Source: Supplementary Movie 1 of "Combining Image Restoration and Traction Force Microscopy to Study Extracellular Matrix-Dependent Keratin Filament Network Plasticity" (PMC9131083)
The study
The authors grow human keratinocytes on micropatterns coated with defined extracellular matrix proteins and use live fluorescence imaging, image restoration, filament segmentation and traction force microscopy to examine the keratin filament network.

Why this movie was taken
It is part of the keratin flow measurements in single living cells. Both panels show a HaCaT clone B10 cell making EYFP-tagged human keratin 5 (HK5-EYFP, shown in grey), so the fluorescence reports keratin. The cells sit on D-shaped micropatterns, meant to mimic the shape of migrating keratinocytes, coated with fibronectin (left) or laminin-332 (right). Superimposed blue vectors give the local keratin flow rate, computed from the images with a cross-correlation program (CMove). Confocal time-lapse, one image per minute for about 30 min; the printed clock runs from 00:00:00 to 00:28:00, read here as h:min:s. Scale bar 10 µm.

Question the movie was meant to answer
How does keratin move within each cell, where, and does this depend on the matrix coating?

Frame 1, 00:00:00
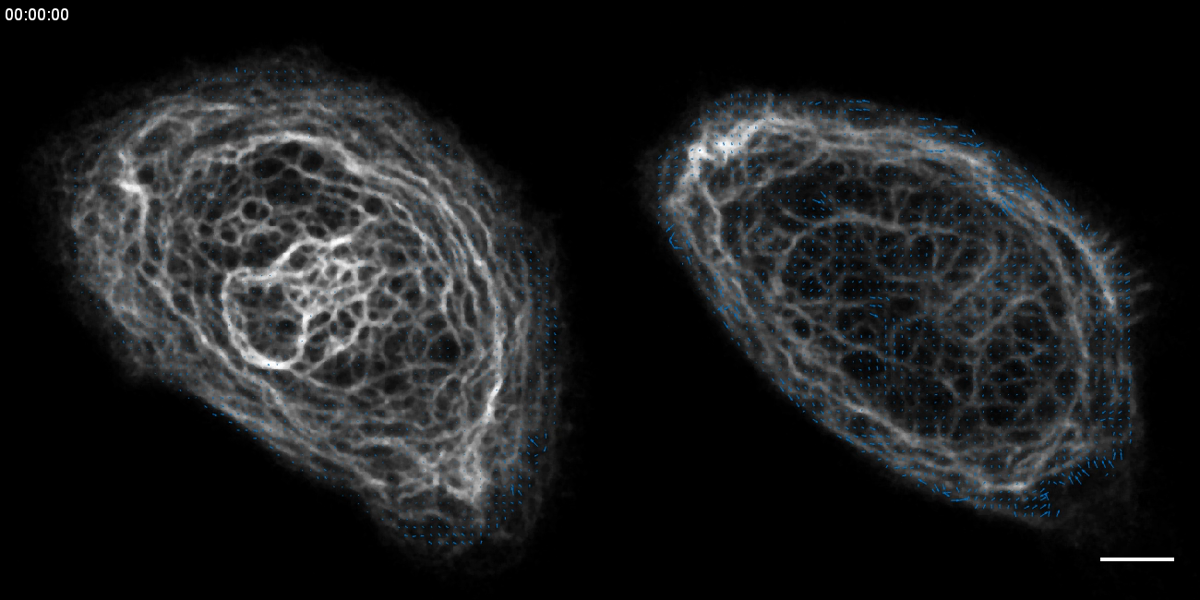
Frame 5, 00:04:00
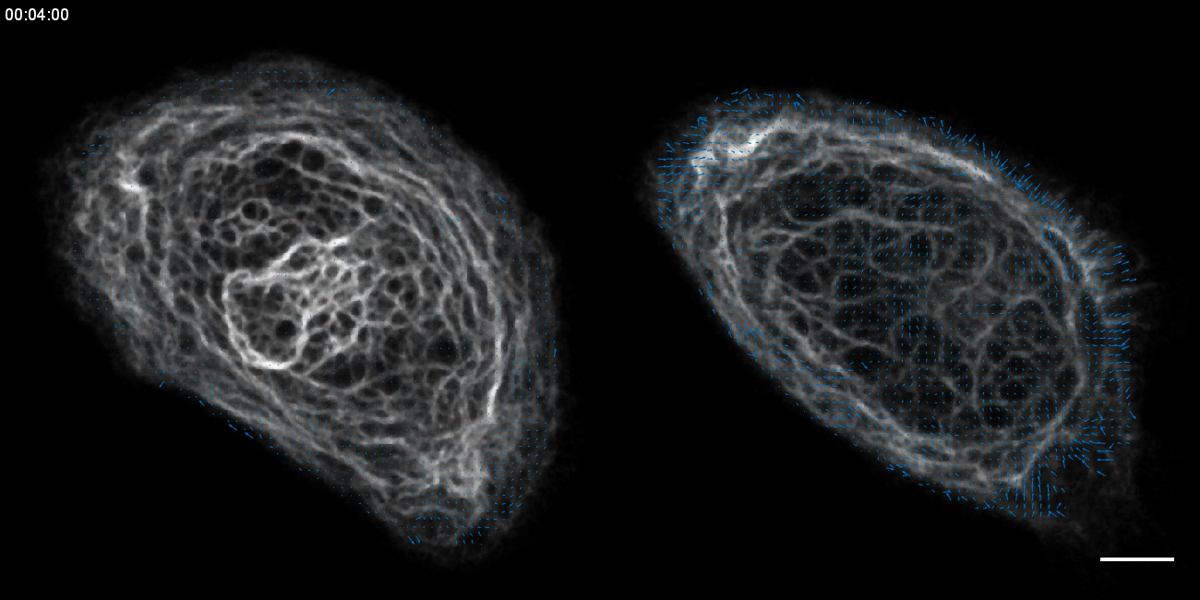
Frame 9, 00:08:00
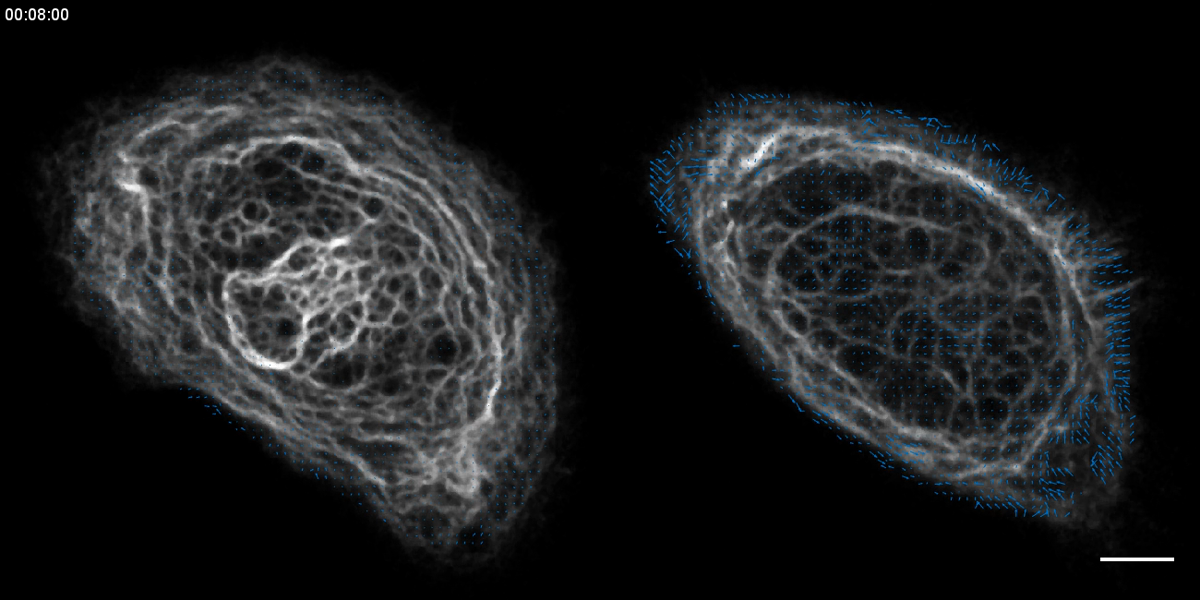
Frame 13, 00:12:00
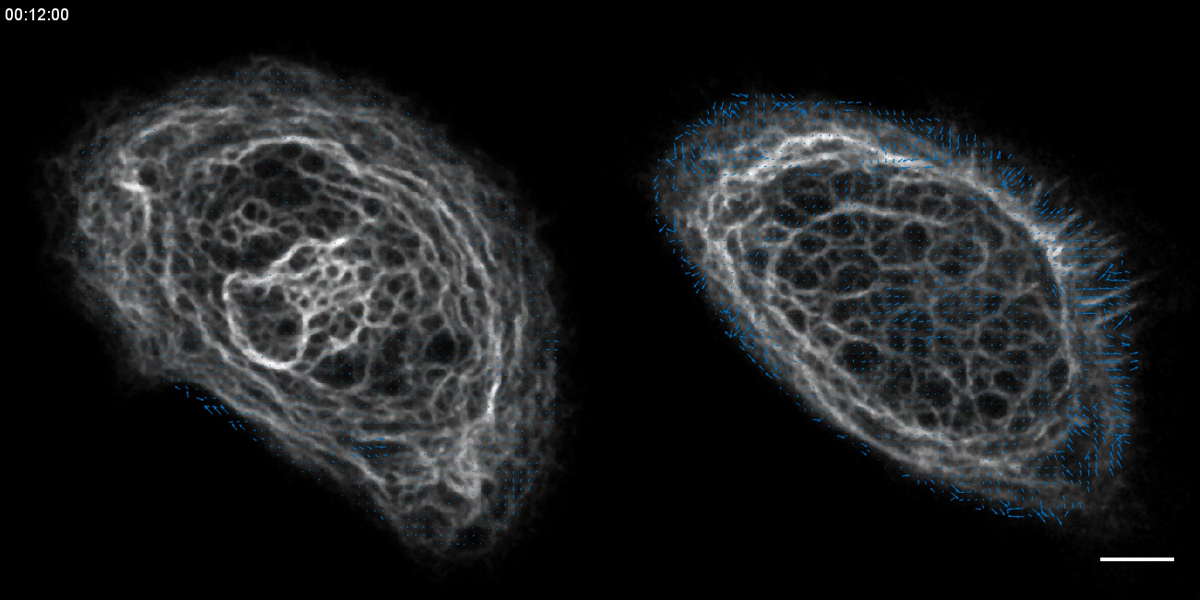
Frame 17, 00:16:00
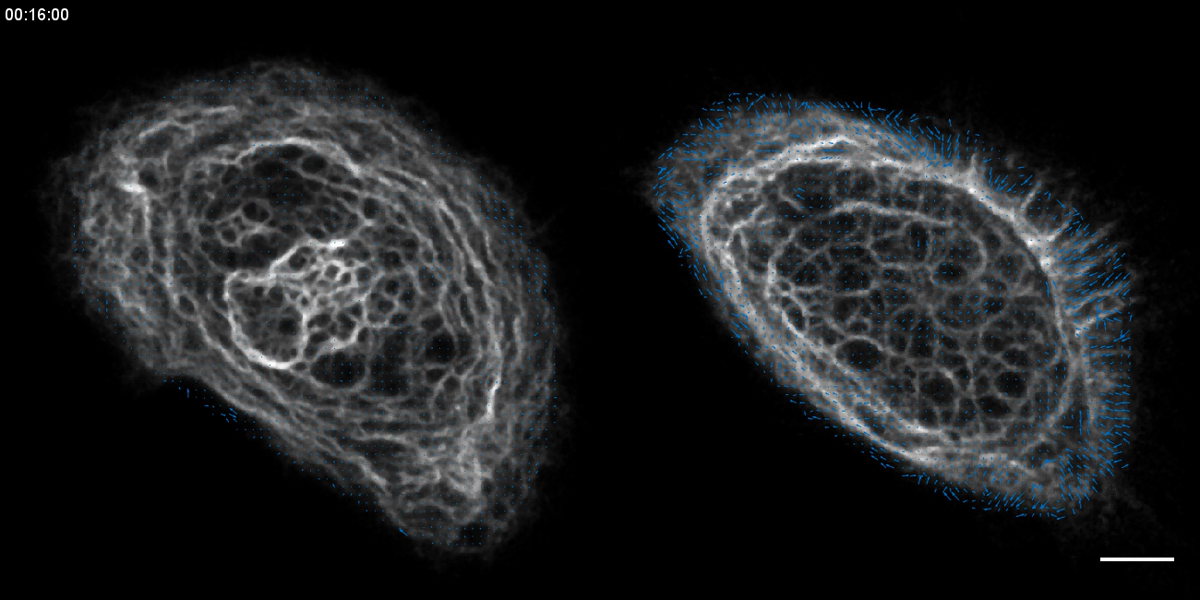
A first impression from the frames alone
Peripheral keratin flows inward about four times faster in the laminin-332 cell, the reverse of simple hemidesmosomal anchorage. Seen: outer HK5-EYFP moves inward throughout the movie at about 0.25 µm/min on laminin-332 and about 0.06 µm/min on fibronectin, where the bundles hardly change. Established: laminin-332 binds α6β4, which hemidesmosomes link to keratin, so tighter anchorage should slow keratin. Inference: hemidesmosomes may be few at this edge or may spare the outer zone, or laminin may speed the actin flow that carries keratin. With one cell per coating and different starting networks, cell-to-cell variation could explain all of it.

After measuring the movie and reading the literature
Skin-cell keratin flows faster on laminin-332
In the one skin cell filmed on laminin-332, keratin a few micrometres inside the edge moves inward faster than in the one cell on fibronectin, as the paper itself already reports for 12 and 11 cells, with a smaller average difference and overlapping values.

Neither the cause nor the generality of this difference can be tested with the movie: there is one cell per coating, and actin, beta4 integrin and plectin were not imaged. The question is whether keratin, which is made near the cell edge and moves inward, does so faster on laminin-332, against what firm hemidesmosomal anchorage would suggest.

The direction is seen. In the laminin-332 cell the fluorescence of the outer 10 µm moves inward in 8 of 8 sectors, by 0.5-1.9 µm; in the fibronectin cell it changes by at most 0.16 µm in 7 of 8. The bright ring sinks 3.6-5.2 µm in four sectors, less in three, and moves outward in one. The outer-5-µm share of fluorescence falls from 0.41 to 0.27 on laminin and is steady on fibronectin. Between 3 and 6 µm from the edge all tracking settings show faster flow on laminin, three- to eight-fold.

The size is not secure. In the outermost 3 µm, one-minute tracking reproduces the first reader's values (0.24 and 0.05), but stricter removal of the printed arrows leaves equal or reversed means, and a longer lag gives overlapping intervals. Kymograph medians differ five-fold, means 2.7-fold, and the method is weak at fibronectin speeds. The straight side of the laminin cell moves at 0.06-0.07 µm/min, near the fibronectin cell. Hence 'partly confirmed'.

The second movie cannot test flow. The source paper already reports the result: Fig. 1 maps these two cells and pools 12 laminin and 11 fibronectin dots, about 76 and 46 nm/min, p<0.05. All laminin dots lie within the fibronectin range, so variation could still explain this pair.

The interpretation is partly supported. Elsewhere, anchorage does slow keratin: plectin loss or absence of hemidesmosome-like structures raises motility in A431 cells, and a beta4 mutant without stable keratin links flows faster on laminin in MCF10A cells. The matrix effect is therefore not simply that brake. The authors suggest that beta4 engagement couples keratin dynamically. I lean towards actin, whose flow keratin follows and which may be less restrained on laminin, where adhesions slip rearward in other cells, but only at 35%.

The nearest paper is the source itself. What remains is a zone-by-zone measurement of one pair and an apparent conflict to test: actin and keratin flow on both coatings, with beta4 intact or uncoupled. The score is low because the finding is already in the paper.

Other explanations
(a) Cell-to-cell variation or starting network state explains this pair. For: 1 cell each; all 12 LN dots (about 36-104 nm/min) lie within the FN range (about 17-109), and 2 of 11 FN dots exceed the LN mean; the LN cell starts with a peripheral ring that collapses inward; its straight side matches FN. Against: pooled p<0.05; inward flow continues after the ring has moved (though slower in the latter). About 30% as sole cause in this pair.
(b) Beta4 engagement itself couples keratin to flow (authors' suggestion). Against: losing plectin or hemidesmosome-like structures raises keratin motility in A431 (PMC4805305); a beta4 mutant without stable keratin links raises keratin flow on laminin (PMC10627833). About 20%, untested here.
(c) Hemidesmosomes few or immature at this edge. Untested; it removes a brake but does not itself make flow faster than on fibronectin. About 20%, may coexist with the main reading.
(d) Artefact. Overlay changes the numbers and abolishes the mean difference in the outermost 3 µm. LN brightness varies (about 45-68 units) and FN dims 16%, but interior sharpness is steady (0.027-0.029 in LN), and the ring displacement is visible without tracking. Under 5% as cause of the 3-6 µm and ring result; likely affects the size at the outermost edge.

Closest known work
Nearest: PMC9131083 (source; opened): same two cells, same direction, pooled statistics. Left as new: only an edge-normal, zone-by-zone measurement of this one pair.
PMC7067805 (opened): CMove; peripheral inward keratin flow tied to migration speed, FN density, stiffness and actin flow; fibronectin on glass in the coating tests, primary keratinocytes.
PMC10627833 (opened): within laminin, a beta4 mutant without stable keratin links has higher keratin flow (n = 12 cells each), actin flow not significantly changed; MCF10A; the passages read report no FN-laminin flow comparison.
PMC4805305 (opened): plectin loss or absence of hemidesmosome-like structures gives faster keratin; A431; no coating comparison.
PMC3391238 (opened): integrins and paxillin flux rearward on laminin, seldom on fibronectin; no keratin.
PMC7924876 (opened): HaCaT hemidesmosomes on laminin-332-rich matrix hold peripheral keratin when actin and microtubules are removed, and keratin motility almost stops.

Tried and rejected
First patch-tracking script returned no output; replaced in a check. Any speed ratio for the outermost 3 µm is rejected: it runs from below 1 (means) to about 4 (lag 1). Optical-flow means at 0-2 µm in FN are noisy (mean 0.22, median 0.06). My earlier three- to eight-fold range is now limited to 3-6 µm. Sector bootstrap CIs describe spread within one cell, not between cells. Video2 viewed and not used as a repeat. 'Cell variation explains everything' is not excluded for this pair.

